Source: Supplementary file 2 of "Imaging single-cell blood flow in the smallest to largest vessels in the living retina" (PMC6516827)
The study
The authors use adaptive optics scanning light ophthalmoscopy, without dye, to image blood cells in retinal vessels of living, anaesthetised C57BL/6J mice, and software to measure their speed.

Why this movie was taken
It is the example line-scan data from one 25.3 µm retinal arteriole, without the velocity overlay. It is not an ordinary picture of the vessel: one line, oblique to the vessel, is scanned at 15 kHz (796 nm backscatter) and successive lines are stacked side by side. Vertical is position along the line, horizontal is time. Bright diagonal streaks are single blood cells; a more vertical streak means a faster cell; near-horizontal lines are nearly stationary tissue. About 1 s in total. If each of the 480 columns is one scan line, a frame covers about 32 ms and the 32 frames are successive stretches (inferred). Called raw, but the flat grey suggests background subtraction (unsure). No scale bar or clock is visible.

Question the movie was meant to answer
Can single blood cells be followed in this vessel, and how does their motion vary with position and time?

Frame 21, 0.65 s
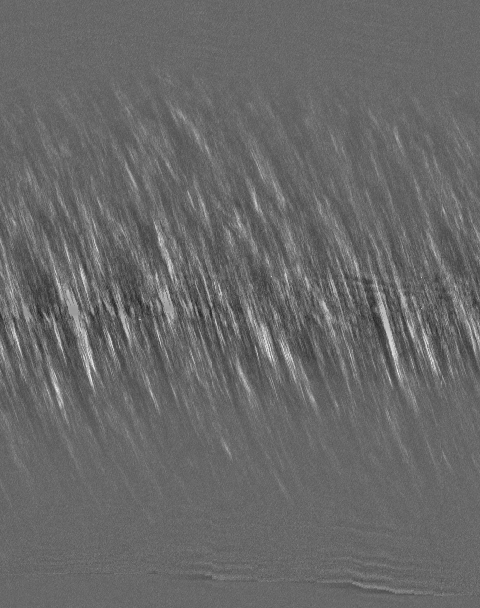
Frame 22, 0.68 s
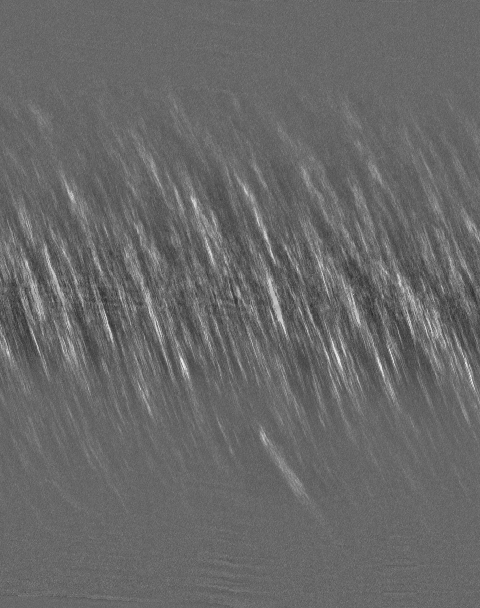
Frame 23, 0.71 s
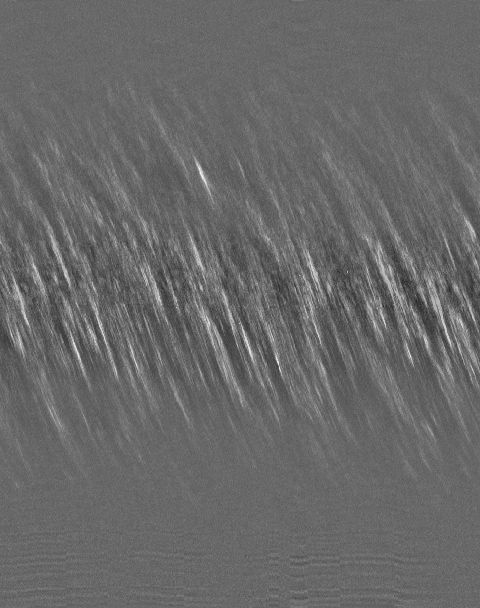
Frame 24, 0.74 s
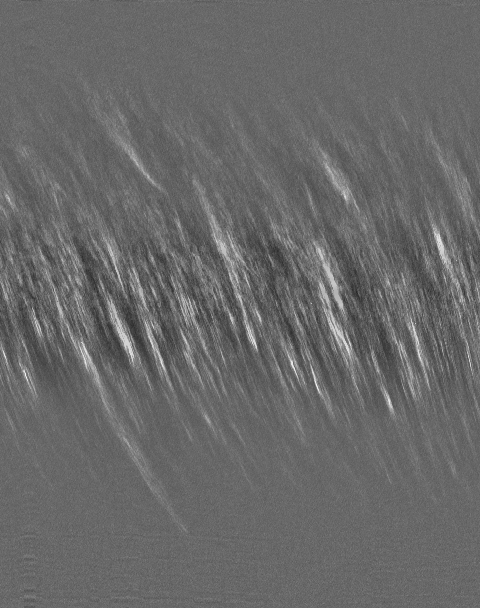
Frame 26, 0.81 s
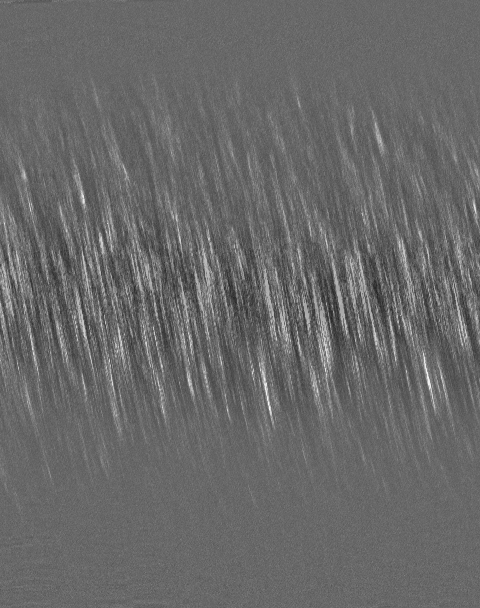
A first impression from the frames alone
One cell or file seems to slow to about half speed while the stream around it does not. Seen: a trace followed for about 7 ms bends steadily and loses about half its steepness, before the upstroke at the end of the stretch. Faint traces at 0.58 and 0.61 s bend the same way. Inference: a cell that stays on its own streamline at constant speed should draw a straight path, so a bend in one continuous object means it moved outward into slower layers, the streamline itself curves or diverges toward a branch, or several cells in successive layers are being joined by eye. A shallow scan angle would lengthen any single-cell trace but would not by itself bend it. If outward migration is real, it is fast for such a small vessel.

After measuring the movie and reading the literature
Bent cell trace mostly mirrors layered flow speeds
A streak that looked like one blood cell braking as it drifted towards the vessel wall is probably two or three pieces lined up, each moving near or a little below the usual speed of its own layer, although this single trace cannot be fully settled from one scan line.

A line is scanned at a shallow angle across a small retinal arteriole, so position along it is also position across the vessel: fast cells mid-lumen, slow ones near the wall. In frame 24 one streak loses half its steepness on its way to the wall, and the first reader wondered whether one cell was moving outward.

What cannot be settled comes first. A single line cannot identify a cell. At this trace's brightness there are 9 near-wall events and 1 joined event, this one; chance gives at least one in 20% of trials. That neither proves nor excludes one long object. The trace also runs 8-25% slower than neighbours at the same depth, which alignment alone does not explain, and the outermost rows have no reliable comparison.

What is seen: the slope falls from about 3 to 1.4 px per line, while other cells, this trace excluded, fall from 2.99 mid-lumen to 2.07 at row 470. So most, not all, of the slowing belongs to the layers. With contrast balanced across rows, the streak shows breaks near rows 340 and 410-430. Of 6 near-wall traces followed by hand, 3 bend clearly and 3 are nearly straight.

Across the movie, 96 of 150 bright streaks at row 430 bow towards slowing, 29 the other way; frame 24's bow there is ordinary, and 96 of 150 bow at least as much. On the entry side the tendency reverses, weakly, and not significantly for the 40 brightest streaks. The 10 s recording of this vessel shows the same reversal. A layered flow sampled obliquely predicts this; general outward migration does not. Long joined traces are no commoner than chance (37 of 120 against 39.2 expected; 5 of 37 against 4.2), while implanted ones were mostly recovered. This limits frequent migration in this vessel, not a single case.

My reading, by inference, is two or three pieces, or a sheared cell, following the velocity profile (70%). A large rotating cell (15%) and one migrating cell (12%) remain possible.

The source paper plots the layered speeds (Figs 4H, 6A, Video 3), arrows similar slow near-wall traces (Fig 4B) and fits this trace with straight pieces (Supplementary file 3). Figs 2 and 5 make eye motion an unlikely cause. PMC4465795 used diagonal scans the same way in rat retina. What is left as new is small: a count of streak bow in one vessel of one mouse, in the direction the known profile predicts.

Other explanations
R1, one cell moving outward about 5 µm in 8 ms (about 0.5 mm/s; scale inferred from 4 µm along line = 0.77 µm across, a check, and about 0.25 µm/px; a 6.7 µm red cell on one streamline covers only about 35 of the trace's about 60 µm). For: length, continuity by eye, trace slower than its layers. Against: breaks; ordinary bow; no excess of joined events; entry-side streaks bow the other way, which argues against migration as the general cause of bow but not against one migrating cell. About 0.12. 
R2, one large or out-of-focus cell (e.g. a leukocyte) rotating or deforming. For: C is wide and stranded; C is slower than its layer; the f24 entry-side trace slows (ratio 0.76, 1 trace) where layers get faster. Against: a rigid body gives a straight trace; B and C differ in width. About 0.15 for the whole trace. 
R3, curved vessel or side branch. No branch seen at the line in Video 1, Figs 1B, 4A; tissue just off the image is not visible. About 0.02. 
R4, eye motion, scan distortion or seams: the trace lies inside one frame; the paper gives eye velocity at least 23 times below blood speed in this vessel (Fig 5A); lines are de-warped. The 10 ms moving-average background subtraction (Fig 2 legend) acts along time at each row and has no evident way to bend a bright streak. About 0.01.

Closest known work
Nearest opened: PMC6516827 (source): same vessel, layered speeds plotted, slow near-wall traces arrowed; bow of individual streaks not analysed. 
PMC4465795 (opened, passages): diagonal line scans across 20-50 µm rat retinal vessels, streak slope read at 10 positions along the line to give the velocity profile; same geometry and same dependence of slope on position, with sparse labelled cells; no statement about bends in the passages read. 
PMC5712576 (opened, passages): radial dispersion of red cells tracked in rat arterioles of 47-93 µm, larger in the core than near the wall; different species, size and method. It shows that sideways movement itself is known. 
PMC9022085, PMC3684769, PMC13351919: abstracts only. 
What is left as new: only a count of streak bow in one vessel, expected from the known profile.

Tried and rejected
Corrected on re-check: (a) the straightened panel in a check used a profile that included the trace itself below row 440, so its near-straightness is partly circular and is no longer used; the trace-free comparison in a check replaces it. (b) The upstream-extension test of a check (120 traces, mean percentile 0.506 and 0.486; adjacent control 0.69) is weak: its far-extension control was itself at chance (0.495) and frame 24 scored high (0.91, 0.83). It is replaced by the shift and implant test of a check, where frame 24 is the only one of 9 and chance gives one in 20% of trials. 
Stitching Video 2 failed; pages were sampled and partly overlap, so its n is inflated. Streak persistence fell to about 0.1 by 60 rows in the lower half, so a 240-row trace is exceptional, which counts for rivals as well as alignment. The segment A ridge fit is unstable. Frame continuity was only roughly checked.

